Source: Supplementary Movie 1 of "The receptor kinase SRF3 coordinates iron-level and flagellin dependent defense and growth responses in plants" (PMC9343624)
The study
The authors study SRF3, a leucine-rich repeat receptor kinase, in roots of Arabidopsis thaliana seedlings. They compare wild-type plants with srf3 mutants on media with different iron levels, or with a bacterial flagellin peptide, and follow root growth, iron-related genes and callose.

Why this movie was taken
It is the wild-type (WT) recording for the analysis of early root growth; a companion movie shows the srf3-3 mutant. Seedlings were grown for 5 days on iron-sufficient medium, then moved to a chamber slide with iron-sufficient medium (75 µM Na-Fe-EDTA; left, labelled +Fe) or medium with no added iron (right, labelled -Fe). The transfer took about 45-60 s. One root is shown per condition. Imaging is transmitted-light brightfield with a 2x objective, in greyscale; there is no fluorescent marker. One image was taken every 5 min for 12 h (145 frames); the printed clock runs from 0 to 720 min. No scale bar is shown.

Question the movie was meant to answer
How do wild-type roots grow over 12 h in each medium, and does growth differ between the two, and if so when?

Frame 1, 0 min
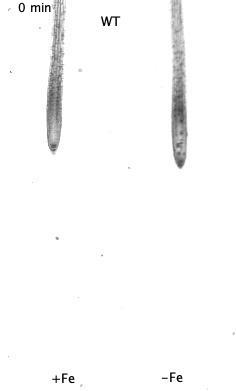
Each of these Arabidopsis primary roots grows only from a short zone at its tip. Stem cells and dividing cells in the meristem, behind the protective root cap, supply small, cytoplasm-rich cells. Shootward of them, cells take up water into their vacuoles, loosen their walls and lengthen several-fold, and this elongation does most of the work of driving the tip forward. Older cells then stop growing and differentiate.

The layout shows here in unstained tissue: each tip tapers to a dark cap, where starch-filled columella cells probably add contrast, followed by a dense young region and then paler older tissue, striped lengthwise most clearly in the +Fe root, as expected of long, vacuolated cells.

Wild-type roots normally acquire iron by acidifying the soil, reducing ferric iron with FRO2 and importing it through IRT1 (PMC10896297). The experiment asks how soon growth registers a drop in external iron, and the srf3 companion movie tests whether SRF3 is involved.

At 0 min both roots are nearly straight and similarly wide, but they are not identical: the −Fe apex already carries dark patches just behind its cap. That root has only just left sufficient medium, so its tissues presumably still hold iron. Its tip starts slightly ahead, which reflects placement, so growth must be judged by advance from each starting point. One frame cannot give a rate, and handling during transfer may itself disturb early growth in both roots.

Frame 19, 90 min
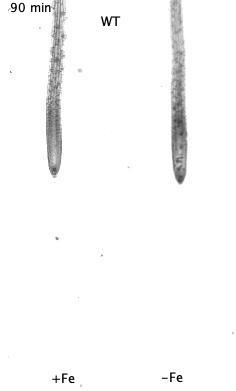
Both roots elongate from the start, but the +Fe root does so faster: over 90 min its tip advances a little over one and a half root widths, against about one for the −Fe root. Tissue texture shows how. In both roots tissue keeps stretching out to six or seven root widths behind the tip, so the growth zones are similarly long, but the fastest-growing −Fe tissue lengthens by only about 17% per hour, against nearly 30% in the +Fe root. The early deficit is therefore weaker cell expansion, not a shorter zone.

The rate difference is present within the first 30 min, when the −Fe tip moves at about 0.7 of the +Fe pace. It then widens, because the +Fe root quickens from about 0.9 to 1.2 widths per hour, perhaps recovering from handling, while the −Fe root stays near 0.65–0.7. Rapid sensing of low external iron is possible, since depletion of internal iron should take longer; pre-existing vigour or transfer stress could also explain it, with one root per condition.

The dark patches near the −Fe apex travel forward with it, as expected if lengthening cells behind push an almost unchanging apex ahead. Small bumps become more prominent along the older +Fe flanks, probably root hairs bulging from epidermal cells that have stopped elongating. The −Fe flanks stay smoother, though focus could explain this.

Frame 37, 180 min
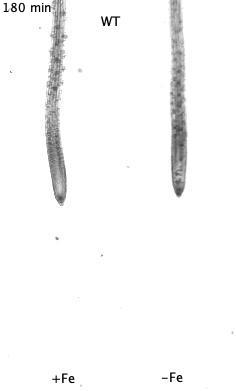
Cell elongation behind both meristems keeps driving the roots forward, but their rates now diverge: the +Fe root continues to accelerate, to about 1.3 root widths per hour, while the −Fe root slows by roughly a quarter from its first-hour pace, to about 0.5. Over 90 min the +Fe tip advances almost two widths, about twice the −Fe distance, and overtakes it between about 135 and 150 min. Older bumps on the +Fe root stay in place as its tip moves away, direct evidence that lengthening is confined to the young zone.

The peak stretching rate of the +Fe tissue has risen to about 43% per hour, whereas that of the −Fe tissue remains near 18%, and −Fe cells now finish elongating nearer the tip, at about six root widths. A slower root with a normal-looking apex therefore reflects weak expansion and slightly earlier exit from elongation, rather than collapse of the meristem. Early iron signalling could restrain wall loosening, but division is not resolved here and a single root cannot exclude individual variation or stress.

The +Fe apex, which began to turn toward its neighbour shortly before 90 min, now visibly curves that way, so cells on its far flank must be elongating more. Uneven auxin, through gravitropism or spontaneous nutation, is a plausible cause; the bend need not reflect iron.

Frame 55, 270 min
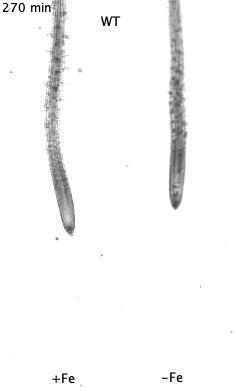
The −Fe root passes through its slowest growth and begins to recover, while the +Fe root keeps elongating faster. The −Fe tip is slowest at about 180–210 min, near half a root width per hour, and by 270 min has regained its first-hour pace. Over the whole 90 min the +Fe tip advances roughly two root widths, against about 0.8 for the −Fe tip. A dip followed by recovery, with the apex intact, fits a temporary check on cell expansion better than progressive injury; whether lost iron or the transfer caused it cannot be told from one root.

Differentiation continues in both. On the +Fe root, epidermal bulges lengthen into thin root hairs, which grow by their own tip growth, and newer bulges form farther along the root behind the advancing apex. The −Fe flanks now carry more prominent rounded bumps. Most arise in tissue that has stopped elongating, so they are probably young hairs, but one on the flank away from the neighbour has held its place since 0 min while growing young tissue slid past, so that one is material lying against the root.

The +Fe apex turns a few degrees further toward its neighbour and then levels off on an oblique heading, so the uneven elongation is evening out and the curve is being fixed as cells mature. The −Fe apex starts to lean gently toward its neighbour too.

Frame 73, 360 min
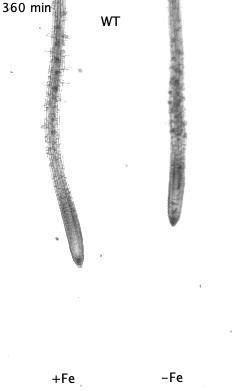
The −Fe root recovers past its starting pace: its growth rises to almost 0.8 root widths per hour by 330–360 min, against about 0.65 in the first half hour and 0.5 at its slowest. Over 90 min its tip advances about 1.1 widths, while the +Fe tip, now at its fastest at about 1.45 widths per hour, advances slightly more than two. The distance between them still widens, but the −Fe root has climbed to roughly half the +Fe rate. This is not the behaviour of a root gradually running out of iron; adjustment to low iron or recovery from transfer stress would both fit.

The way it grows has changed as well. The fastest-growing −Fe tissue now stretches at about 37% per hour, close to the 44% of its neighbour and about double its own earlier rate. Its cells, however, stop elongating about five root widths behind the tip, compared with more than six and a half in the +Fe root. What now holds it back is mainly a shorter elongation zone.

Maturation follows the +Fe tip: older hairs lengthen, and paler tissue with clear cell outlines appears behind the dark young zone, while the oblique heading holds. The −Fe root also adds paler tissue there, but its rounded bumps stay put and barely lengthen, so they could be stalled hairs or hairs seen end-on.

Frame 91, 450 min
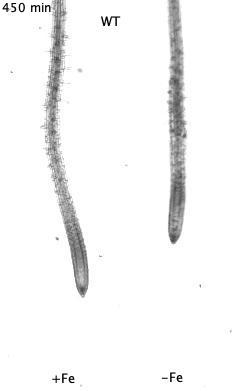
Both roots pass their fastest growth and begin to ease. The +Fe root falls from about 1.45 to 1.2 root widths per hour and the −Fe root only slightly, from 0.8 to 0.75. Over 90 min the +Fe tip advances just under two widths and the −Fe tip about 1.16, so the −Fe root now runs at about 60% of the +Fe rate, its narrowest gap since the first 90 min. Because the +Fe root slows more, the narrowing is relative slowing of the neighbour rather than further catch-up.

The remaining deficit lies mainly in how long cells keep growing. The fastest-growing tissue stretches at similar rates in the two roots, about 36% per hour in −Fe and 39% in +Fe, but −Fe cells finish elongating about five root widths behind the tip and +Fe cells about six and a half. Cell production is not resolved, so fewer cells entering the zone could also contribute.

The +Fe apex gradually turns back toward its original axis, so elongation is now slightly greater on the flank facing its neighbour. This is probably a gravitropic correction or nutation mediated by auxin, while the older bend stays fixed. The −Fe apex keeps its own slight lean.

New epidermal bulges follow the +Fe tip. Behind the −Fe young zone, newly elongated tissue also becomes rougher, as expected if hairs are beginning there, though the older blobs scarcely lengthen.

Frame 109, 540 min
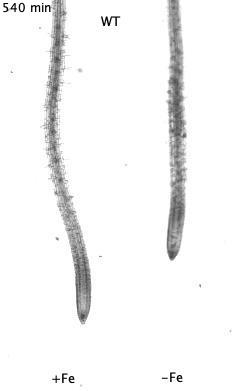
Growth eases further in both roots: over 90 min the +Fe root slows to about 1.1 root widths per hour and the −Fe root to just under 0.7. The +Fe tip advances about 1.75 widths and the −Fe tip about 1.1, so nine hours after transfer the −Fe root still runs at some 60% of its neighbour's rate. A slowdown shared by both media points to something other than iron, such as conditions in the chamber or a daily rhythm. The −Fe apex stays intact, and its deficit still comes mostly from a shorter elongation zone, with cells stopping about five root widths behind the tip.

The +Fe apex finishes straightening by about 510–520 min, and its tip now heads along the root's original axis. Elongation on its two flanks has therefore evened out again, leaving an S-shape in older tissue. The −Fe apex, leaning gradually toward its neighbour for some five hours, is now about 6° off, so gentle reorientation occurs in both media.

Epidermal bulges keep forming behind each tip. In the −Fe root, bumps arise about five root widths from the apex, closer than the obvious bulges of the +Fe root, at seven or more. Hair initiation there is not delayed in position: cells leave elongation after a shorter distance and start to bulge sooner along the root.

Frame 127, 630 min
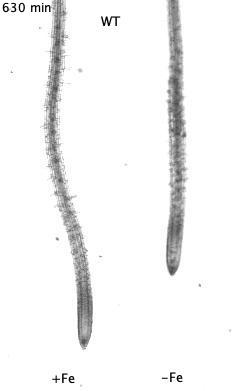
The +Fe root reaches its slowest pace since the first hour, about 1.1 root widths per hour, and its elongation zone starts to shorten. Its cells now finish lengthening about six root widths behind the tip, against nearly six and a half in the previous interval. The −Fe zone, already shorter, ends at about five. In each root the front where dense young tissue gives way to paler tissue moves with the place where cells are lengthening fastest, so it marks cells in mid-elongation as they become vacuolated. It draws a little closer to the tip in both.

The +Fe tip advances about 1.6 root widths and the −Fe tip about one, so the −Fe root still runs at about 60% of the +Fe rate. Peak stretching is about 31% per hour in −Fe tissue and 37% in +Fe, while the −Fe zone is roughly 30% shorter. Early exit from elongation therefore contributes more to the deficit than slower expansion within the zone. Both roots are easing at once, so this drift need not concern iron.

The lean of the −Fe apex eases, so elongation on its flanks is evening out. New bulges form on recently elongated +Fe epidermis, nearer the tip than before, while its older hairs change little. A few −Fe bumps lengthen into short projections, showing that at least some of them are hairs.

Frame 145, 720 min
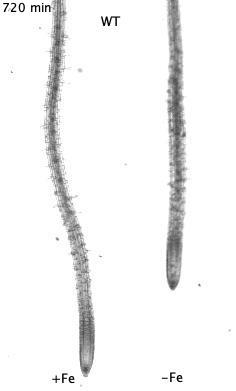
Cell elongation still drives both roots at 12 h, without arrest. The +Fe root picks up again, from about 1.1 to 1.25 root widths per hour, as its fastest-growing tissue returns to stretching at about 44% per hour. The −Fe root drifts down to about 0.6. Over 90 min the +Fe tip advances about 1.8 widths and the −Fe tip just under one. Summed over the movie, the −Fe root gains slightly more than half as much length. The difference appears within the first half hour, too early for simple exhaustion of internal iron to be the likeliest cause, but one root per medium cannot exclude vigour or transfer stress.

In both roots cells now finish elongating closer to the tip than at the start: about 4.7 root widths behind it in −Fe and 5.8 in +Fe, compared with about 6.7 in both during the first 90 min. The dense young zone shortens to match, so it follows elongation rather than simply marking the lateral root cap's edge. The −Fe root thus ends with both a shorter zone and weaker expansion within it.

Older +Fe tissue keeps its S-bend and bulges in place while new bulges follow the tip, so growth remains apical, and the −Fe apex has almost lost its lean. This wild-type movie alone leaves SRF3's role open.

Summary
The root tip advances because the meristem supplies small cells that then take up water, loosen their walls and lengthen. Older cells stop elongating and differentiate. Both roots ran this system throughout 12 h with their apices keeping their shape, while older bends and bumps stayed in place as the tips moved away, showing that growth was apical.

The +Fe root gained about 15 root widths; the −Fe root gained about eight. Neither was steady. The +Fe root quickened from about 0.9 to 1.45 widths per hour by 300 min, eased to 1.1 by 570 min, then rose to 1.25. The −Fe root began near 0.65, dipped to 0.5 at about 180–210 min, recovered to 0.8 by 360 min and drifted back to 0.6. Tissue movement shows two phases of the deficit. At first −Fe tissue stretched slowly (about 17% per hour at its fastest, against nearly 30%) over an equally long zone. From about 270 min it stretched almost as fast as its neighbour, but its cells stopped growing five root widths behind the tip instead of six or more. The +Fe apex turned from shortly before 90 min and straightened by about 520 min, leaving an S-shape in mature tissue. Root hairs lengthened on +Fe epidermis, while most −Fe bumps stayed short. Individual cell length and division were not measured.

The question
Both wild-type roots grew continuously, and the −Fe root grew more slowly from the first half hour, at about 0.7 of the +Fe pace. By 180 min the +Fe tip, which began behind, had overtaken it. The −Fe rate fell to about 40% of the +Fe rate near 180–240 min, returned to about 60% from 360 to 630 min, then fell to about half. The 360, 540 and 720 min frames show the gap widening without arrest.

The movie answers the question partly. It is clear about the growth of these two roots. It cannot show that low iron caused the difference, because there is one root per medium, no record of growth before transfer, and transfer stress or vigour could differ. In other work low iron reduces early root growth in most Arabidopsis accessions (PMC6834251). In the companion srf3-3 recording the two roots advance about equally, 11–12 widths each, which fits a role for SRF3 in the slowing. But a wild-type control from the study's flagellin experiment (flg20) gained only about 11 widths, so individual roots vary widely. The early onset would fit fast sensing of external iron, but equally a difference that existed already.

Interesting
First, the −Fe root switches from weak expansion in a long zone to near-normal expansion in a short one, and its dense young zone shortens in step. Its cells may be leaving elongation sooner as they adjust to low iron, or the root may be recovering from transfer with a smaller growth zone. The +Fe zone also shortens late, by less. Confidence is moderate to high for the shortening in this root, low for the cause. Membrane-marker imaging with cell-length profiles in many roots, including mock transfers, would separate these.

Second, +Fe epidermis bears thin hairs by about 270 min, whereas −Fe epidermis carries mostly rounded bumps, with a few short projections by 630–720 min. Low iron might limit hair tip growth; Arabidopsis on iron-free medium is known to form hairs branched at the base (PMC3877749). Confidence is low to moderate, since bumps could be hairs seen end-on, and one conspicuous bump is material beside the root that was there at 0 min. Higher-magnification imaging of many roots, with iron resupply, would test this.

Third, the −Fe apex carries dark patches at 0 min that stay one to two root widths behind the tip throughout and partly fade by about 450 min. They could be loosening root cap cells or transfer damage, which might itself slow growth. Confidence is low. Viability staining and mock transfers would test this.

